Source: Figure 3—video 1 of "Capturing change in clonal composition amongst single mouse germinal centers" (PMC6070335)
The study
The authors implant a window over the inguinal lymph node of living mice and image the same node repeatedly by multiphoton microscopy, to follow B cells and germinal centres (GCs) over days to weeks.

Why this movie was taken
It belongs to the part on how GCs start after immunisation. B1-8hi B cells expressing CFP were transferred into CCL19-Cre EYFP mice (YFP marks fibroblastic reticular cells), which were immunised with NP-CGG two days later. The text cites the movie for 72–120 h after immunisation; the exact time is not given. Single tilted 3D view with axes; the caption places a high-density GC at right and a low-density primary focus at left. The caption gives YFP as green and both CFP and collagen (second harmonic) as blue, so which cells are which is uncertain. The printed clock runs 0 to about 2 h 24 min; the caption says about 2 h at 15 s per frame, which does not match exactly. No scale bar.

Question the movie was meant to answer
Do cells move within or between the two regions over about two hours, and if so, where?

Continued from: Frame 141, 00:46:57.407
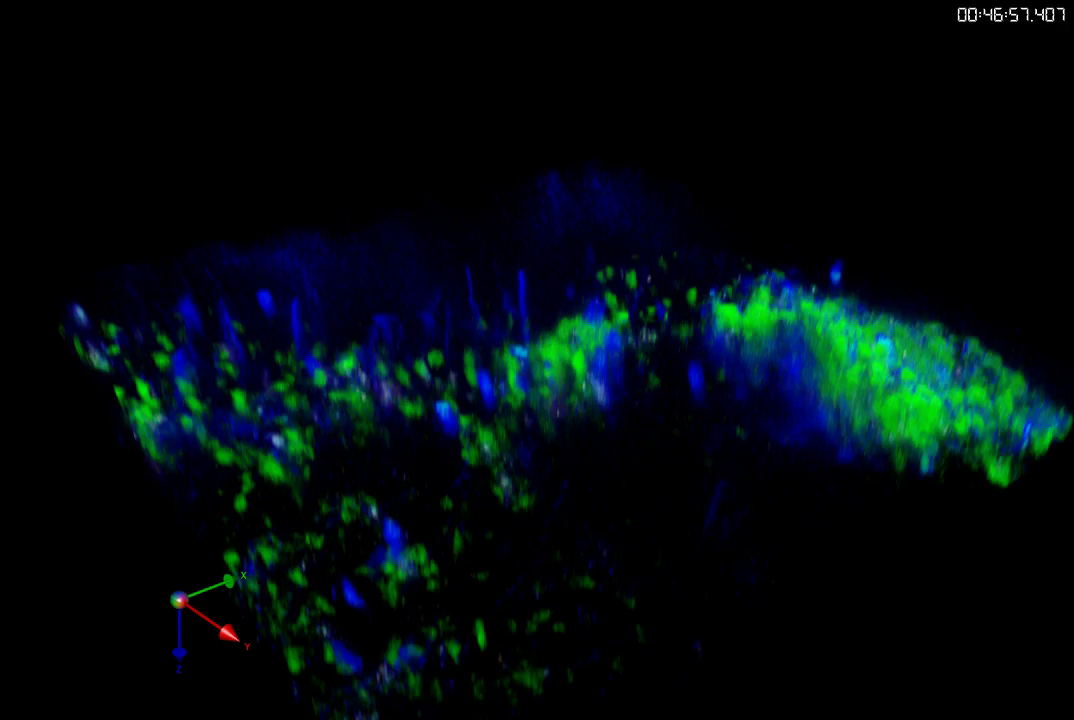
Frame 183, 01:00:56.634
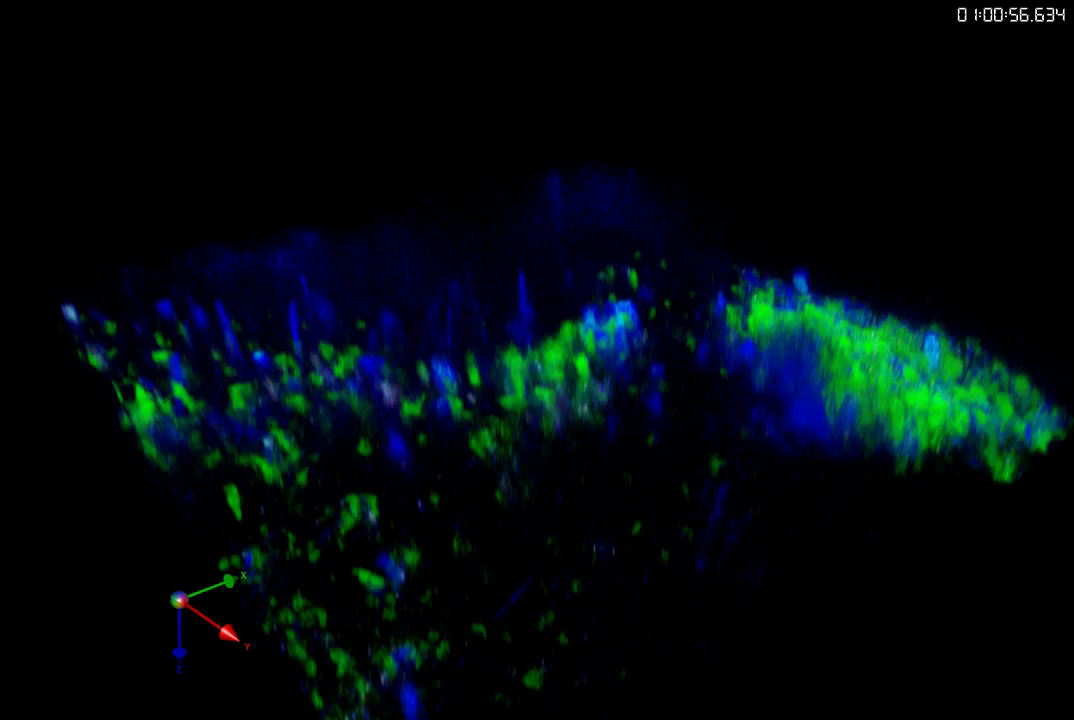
Probable CFP-bearing B cells make their longest journeys so far, within each site rather than between them. One large body leaves the vicinity of the deep group. From about 51 minutes it moves up toward the capsule side, lengthening as it crosses sparse tissue, and ends near the underside of the upper focus. Nearby fibres barely move, so this is sustained crawling, although the tilted view cannot say how much of the path is depth. It may be the cell that protruded from the group or its deeper neighbour, whose paths become hard to separate. In the upper focus another body runs away from the GC, about four body widths in seven minutes.

In the GC, the traveller pauses at the far end until about 51 minutes, then heads back along the superficial side, an apparent reversal that favours wandering. A second body moves the same way over the near half from about 50 minutes, while the YFP-channel pattern stays put.

The cell outside the GC also reverses, moving toward the gap and settling against the margin, without visibly entering. The gap body edges toward the middle cluster and dims. Mixed signal grows at that cluster's gap-facing edge, but recruitment there is unproven.

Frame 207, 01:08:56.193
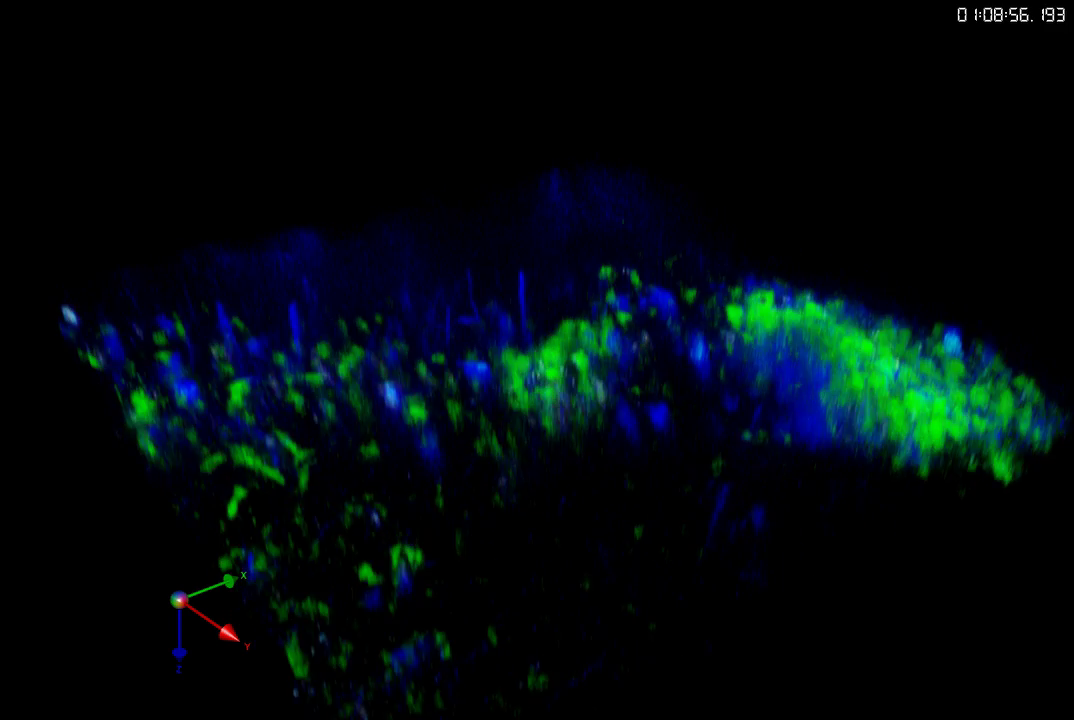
The gap between the sites is now an active crossing zone, where probable B cells pass in opposite directions. From about 62 minutes, a CFP/collagen-channel body emerges near the deep fibres beneath the gap and climbs steadily toward the capsule, finishing beside another body just deep to the middle cluster. The fibres near its path do not travel with it, so this is probably a crawling cell.

The mixed-signal edge of the middle cluster meanwhile breaks up. From about 65 minutes, two bodies separate from it: an elongated one steps toward the GC, ending close to the near margin but not visibly entering, while a more superficial one edges into the gap more slowly. The earlier gathering there was therefore temporary. These departures do not establish attraction to the GC.

In the upper focus, the climbing body overlaps a brighter one, forms a long streak, then resolves into a compact body and a dimmer, deeper part: another brief contact, or overlap. The GC traveller turns back toward the far end, which again favours wandering.

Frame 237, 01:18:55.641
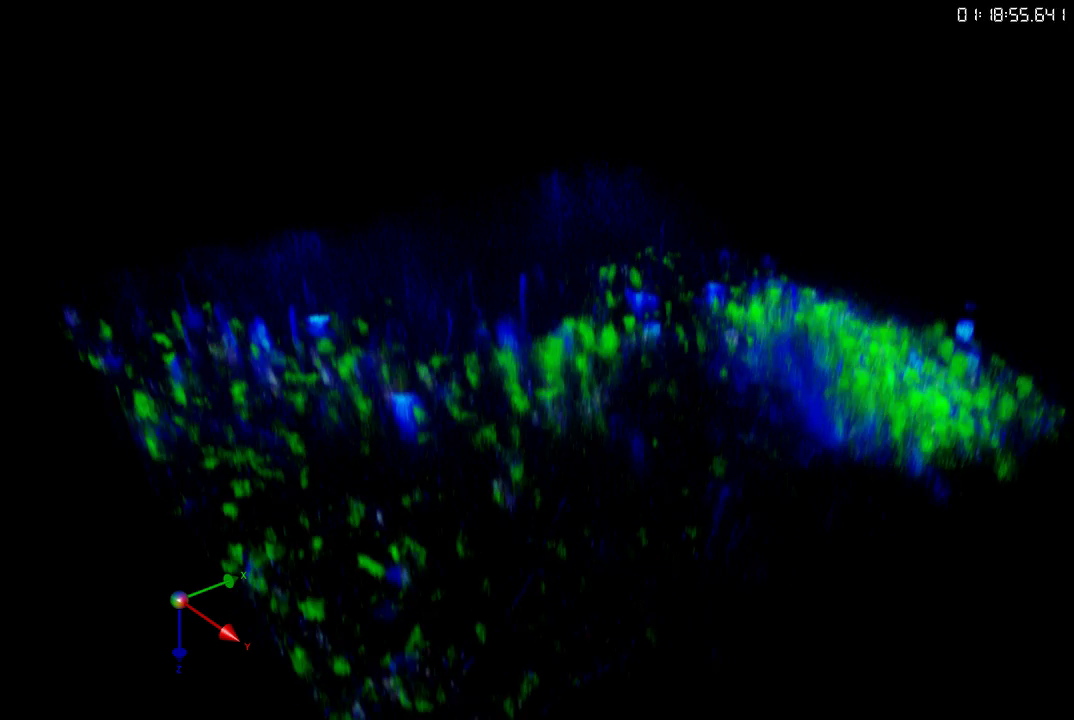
Probable CFP-bearing B cells now travel from the middle cluster's edge to the GC border, and some start back. Both bodies that left the cluster reach the GC's near margin by about 72–73 minutes. The superficial one gains mixed signal as it arrives and leaves a narrow point trailing into the gap behind it, like the tail of a crawling cell. At about 76 minutes bright signal backs off the margin, and by 77 minutes a chain of bodies spans the superficial gap. It then resolves into one group near the middle cluster and another at the GC edge. Arrival at the border is therefore visible, but overlap hides whether any cell enters, and identities within the chain are uncertain.

Along the GC's far superficial border, a second body steps toward a resident one and meets it at about 77 minutes. Afterward one bright body sits just outside the margin, again leaving exit possible but unproven. The resident's mixed signal travels with it, so it belongs to that cell rather than to a neighbour.

In the focus, a deeper body climbs to a YFP-channel neighbour and stays beside it for about seven minutes. Some contacts may therefore last longer than the brief touches noted earlier, though overlap along depth remains possible.

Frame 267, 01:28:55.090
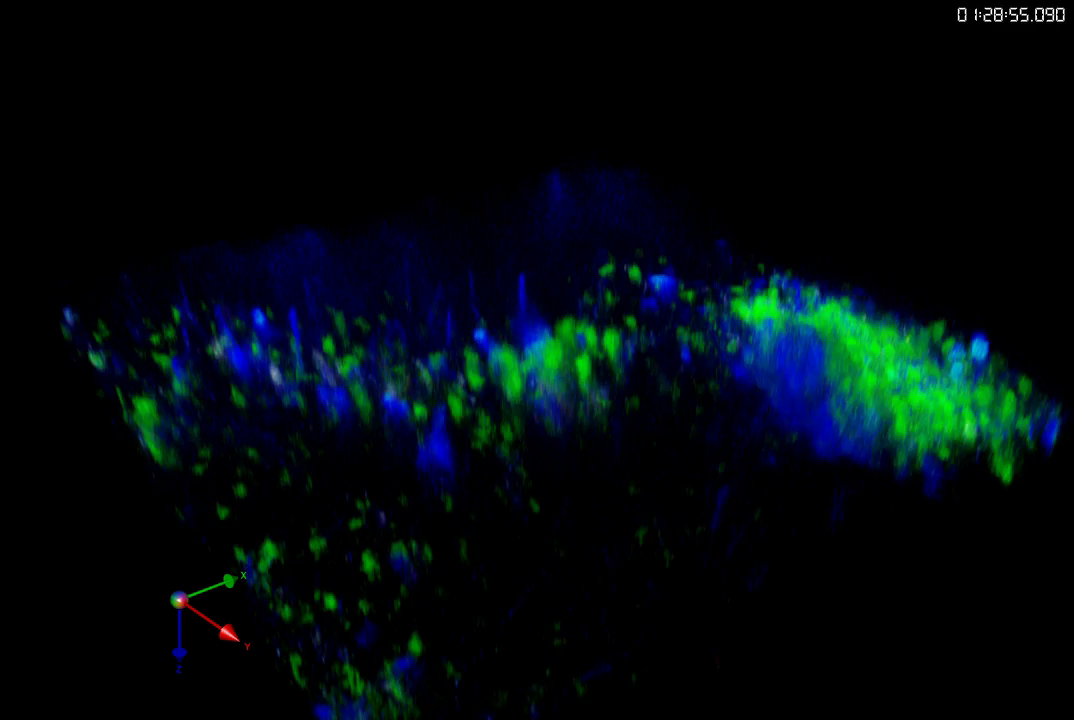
A probable CFP-bearing B cell leaves the GC's border in view. Between 79 and 84 minutes it steps from the near superficial margin to the middle of the gap, with a faint strand of signal trailing toward the GC, then pauses. Whether it had been inside the GC is unseen, so this shows departure from the border, not proven exit.

A second mixed-signal body, probably from the chain seen earlier, moves through the gap and reaches the middle cluster by about 84 minutes. It then passes through or across the cluster to its focus-facing side by 89 minutes, while the nearby strand stays put. Cells thus move from the gap toward the focus, although none is followed into it.

Between the focus and that cluster, one large body gives way to two separate bodies by 82 minutes. A second cell already beside it explains this as well as division. The body nearer the cluster rounds up, joins a smaller one at about 87 minutes, then slips deeper with a tapered end trailing toward the capsule, like a crawling cell leaving a brief contact.

In the deep group, another body steps away from the GC, then slows. Two bright bodies now flank the GC's far superficial margin, without visible entry or exit.

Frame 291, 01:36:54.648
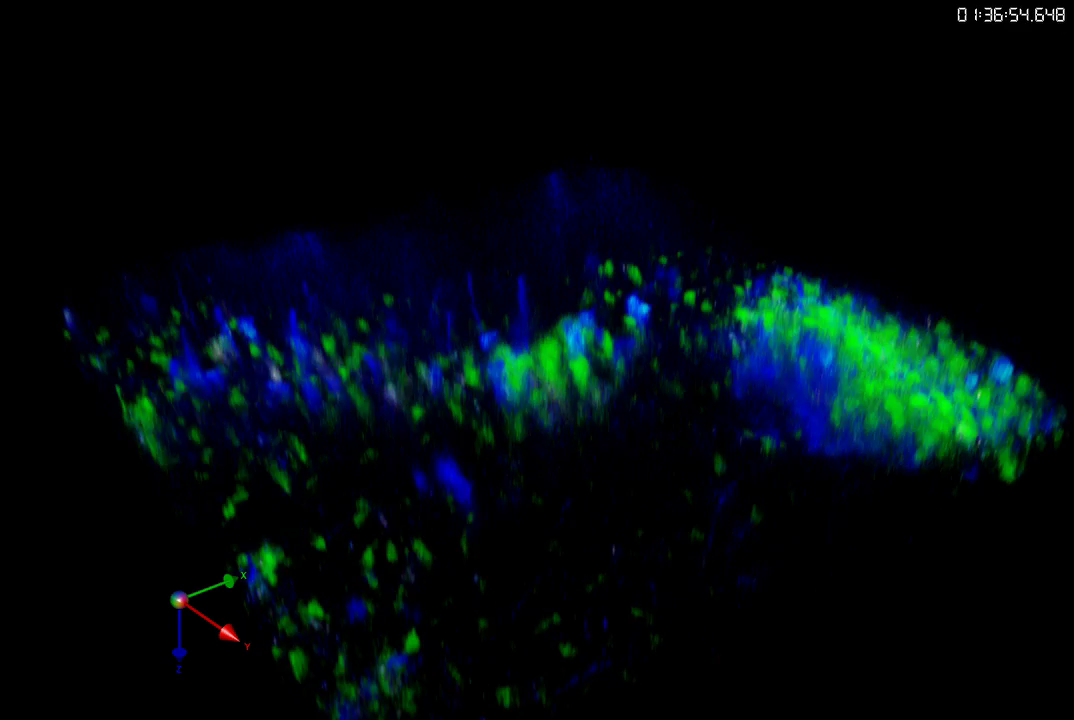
Probable CFP-bearing B cells keep changing course, and the large cell below the focus now gives a clear example. It sinks deeper until about 93 minutes with its tapered end trailing, rounds up, then lengthens again and turns toward the GC. Pausing and re-extending along a new axis is what crawling lymphocytes do when they turn. A smaller body shows behind it by 97 minutes, perhaps a neighbour or a piece of trailing cell; division is not established.

The cell that left the GC's near border resumes its journey across the superficial gap at about 91 minutes and reaches the middle cluster's edge by about 95–97, roughly 16–18 minutes after leaving. It pauses on the way, so this is stop-and-go crawling. Another body brightens within the cluster from about 94 minutes. With the earlier moves the other way, cells now appear to travel between GC border and cluster in both directions.

At the GC's far superficial border, a body sits just outside from about 93 to 95 minutes, then is lost without a path. Its bright neighbour slides along the margin toward the far end and now overlaps the GC, so entry is possible but depth overlap could mimic it. No cell is followed between the GC and the focus.

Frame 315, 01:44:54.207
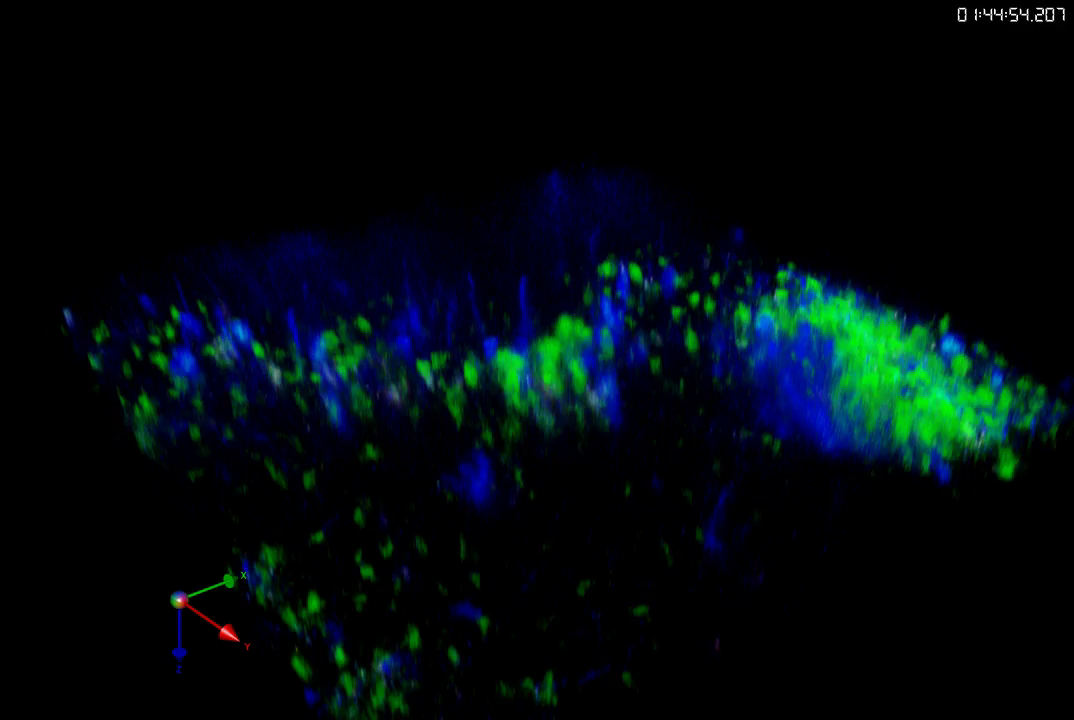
Probable CFP-bearing B cells keep crawling in opposing directions, even at about the same level of the focus. Just above the deep group, a body comes into view by 98 minutes and takes steady steps toward the GC while a neighbour moves the other way, toward the group. They were already well apart when both were first seen, so division is a poor explanation, and drift cannot produce opposite paths.

The large cell below the focus has slowed. It edges slightly toward the GC, then becomes ragged and lobed by 105 minutes, perhaps as it probes for a new heading, though overlap with its smaller neighbour could look similar.

At the middle cluster, mixed signal fades and CFP/collagen-channel bodies line its gap-facing edge, so the earlier gathering loosens again. Beneath the gap, a body visible from about 102 minutes steps toward the GC and reaches a fibre, possibly using it as a track.

Bright bodies still flank the GC's superficial margin, one newly distinct with its origin unseen. No cell is seen crossing between sites.

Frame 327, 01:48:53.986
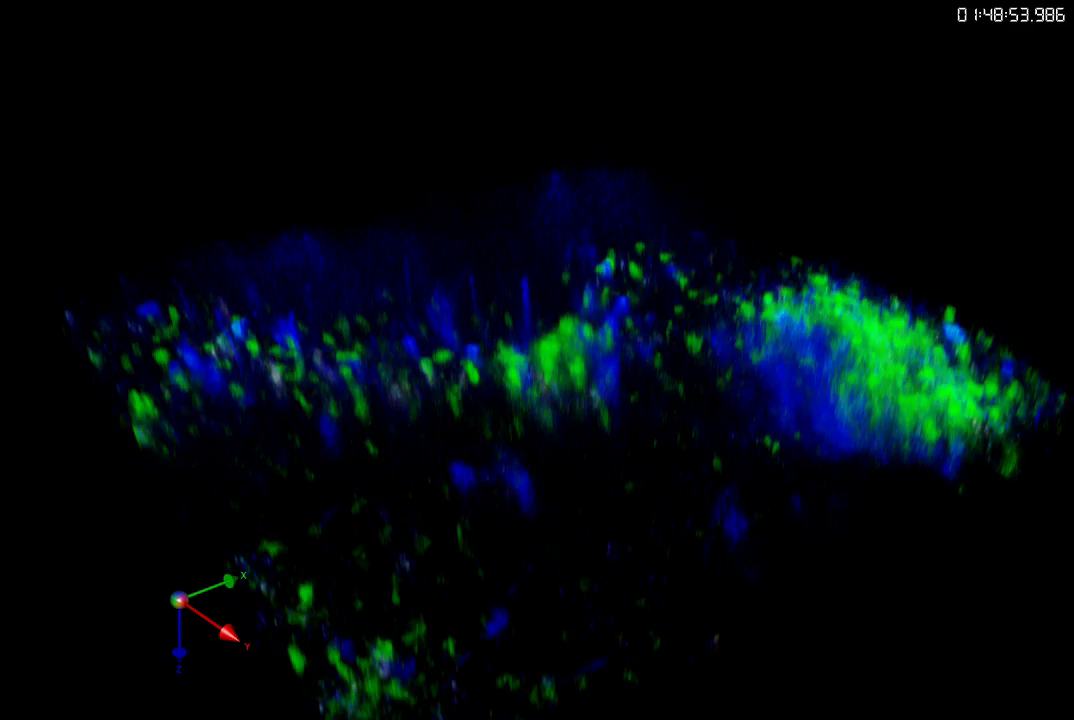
Probable CFP-bearing B cells are separating after close contact. The ragged shape below the focus proves to be two bodies. A small one, faint beside it at about 106 minutes, rounds up and stays, while the larger stretches deeper and edges toward the GC. The neighbour seen there earlier makes parting likelier than division, and suggests that the lobes came partly from overlap.

The upper focus shows both parting and meeting. A long streak resolves into one body climbing toward the capsule, away from the GC, and another left deeper, while two neighbours join into a broad shape. Above the deep group, the GC-bound cell briefly touches a body in the other channel, then brightens, rounds and nearly stops.

Beneath the gap, the body leaves the end of the fibre and becomes compact a little nearer the GC, while the fibre remains visible behind it. It crawled past the fibre, but whether it used it as a track cannot be told. Deep YFP-channel bodies dim together, suggesting a depth or signal change rather than cell loss. Bodies still flank the GC, with no crossing between sites.

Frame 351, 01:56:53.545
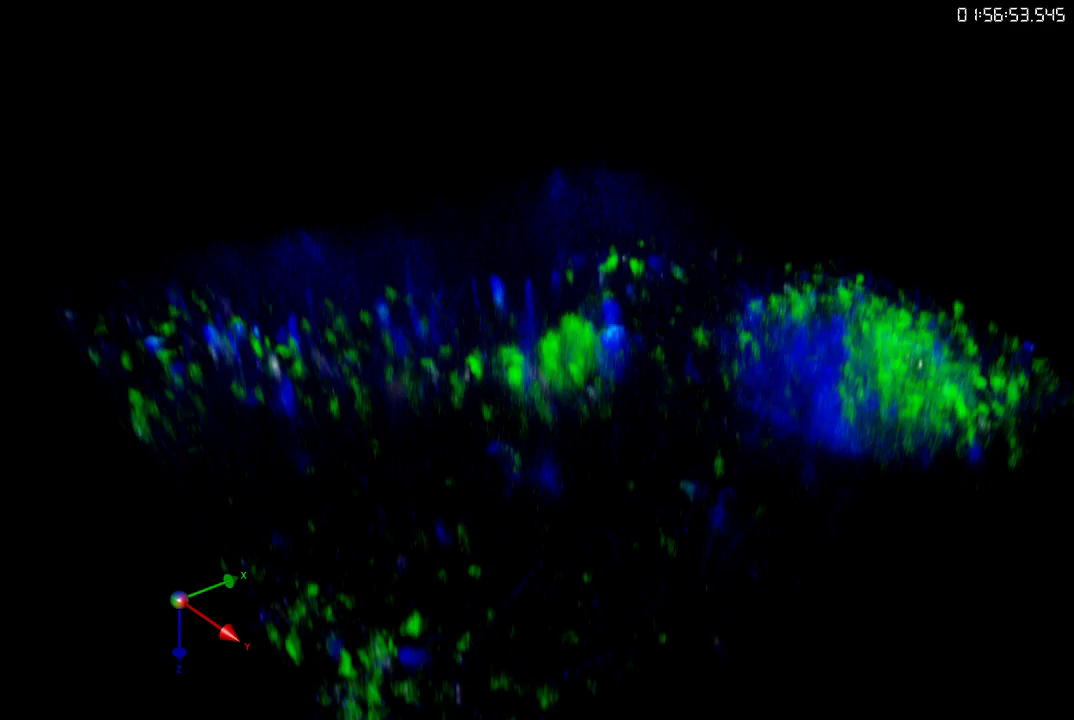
Probable CFP-bearing B cells keep reversing course, so short directed runs are again poor guides to where a cell ends up. The cell above the deep group turns back: it moves steadily away from the GC and slightly deeper, lengthens at about 1 h 55 min, then rounds up at the group's edge. Beneath the gap, another cell also heads back, climbing away from the GC before it fades. Nearby fibres do not follow these paths.

Below the focus, the small cell did not stay, as I suggested. It moves after its larger neighbour, and a YFP-channel body appears between them at about 1 h 55 min; both then dim. Mixed signal regathers at the middle cluster's gap-facing edge, perhaps through renewed contact.

In the GC, the flanking CFP/collagen patch expands as overlying YFP-channel signal recedes along a broad front. B cell rearrangement is possible, but so broad a change could come from a shift in the sampled tissue. No crossing between sites is visible.

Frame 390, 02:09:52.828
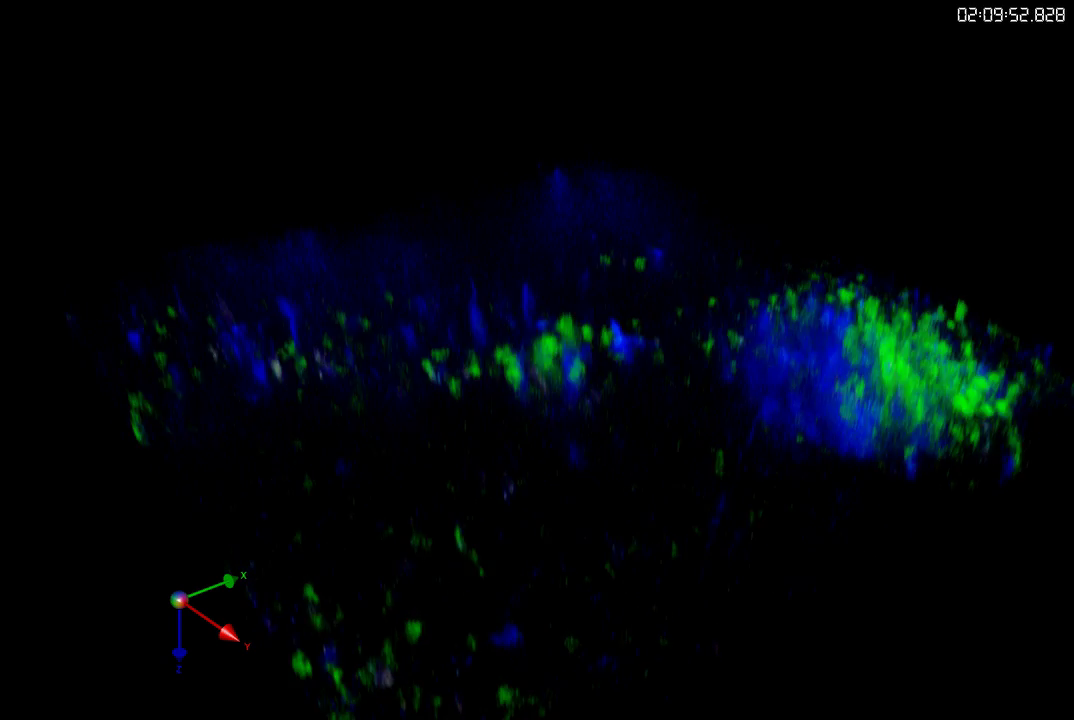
Probable CFP-bearing B cells push into and out of the middle cluster, while YFP-channel bodies beside them stay put. CFP/collagen-channel bodies gather at the cluster's gap-facing edge, with strong mixed signal at about 2 h 03–05 min. They then separate: one lies within or across the cluster's deeper part, while another stretches into the gap toward the GC. The regathering noted earlier was therefore temporary, and the departing cell does not reach the GC.

Near the deep group, a body, probably the cell that had just returned there, heads back toward the GC. It elongates at about 2 h 07 min, then becomes more compact. A YFP-channel neighbour hardly moves, so this is crawling rather than drift, and another reversal.

YFP-channel bodies dim and thin out across the focus and deep group while the capsule haze persists. Bleaching or a depth change is likelier than mass departure, because no stream of cells is seen leaving. The GC's flanking CFP/collagen patch persists, and no cell visibly crosses between sites.

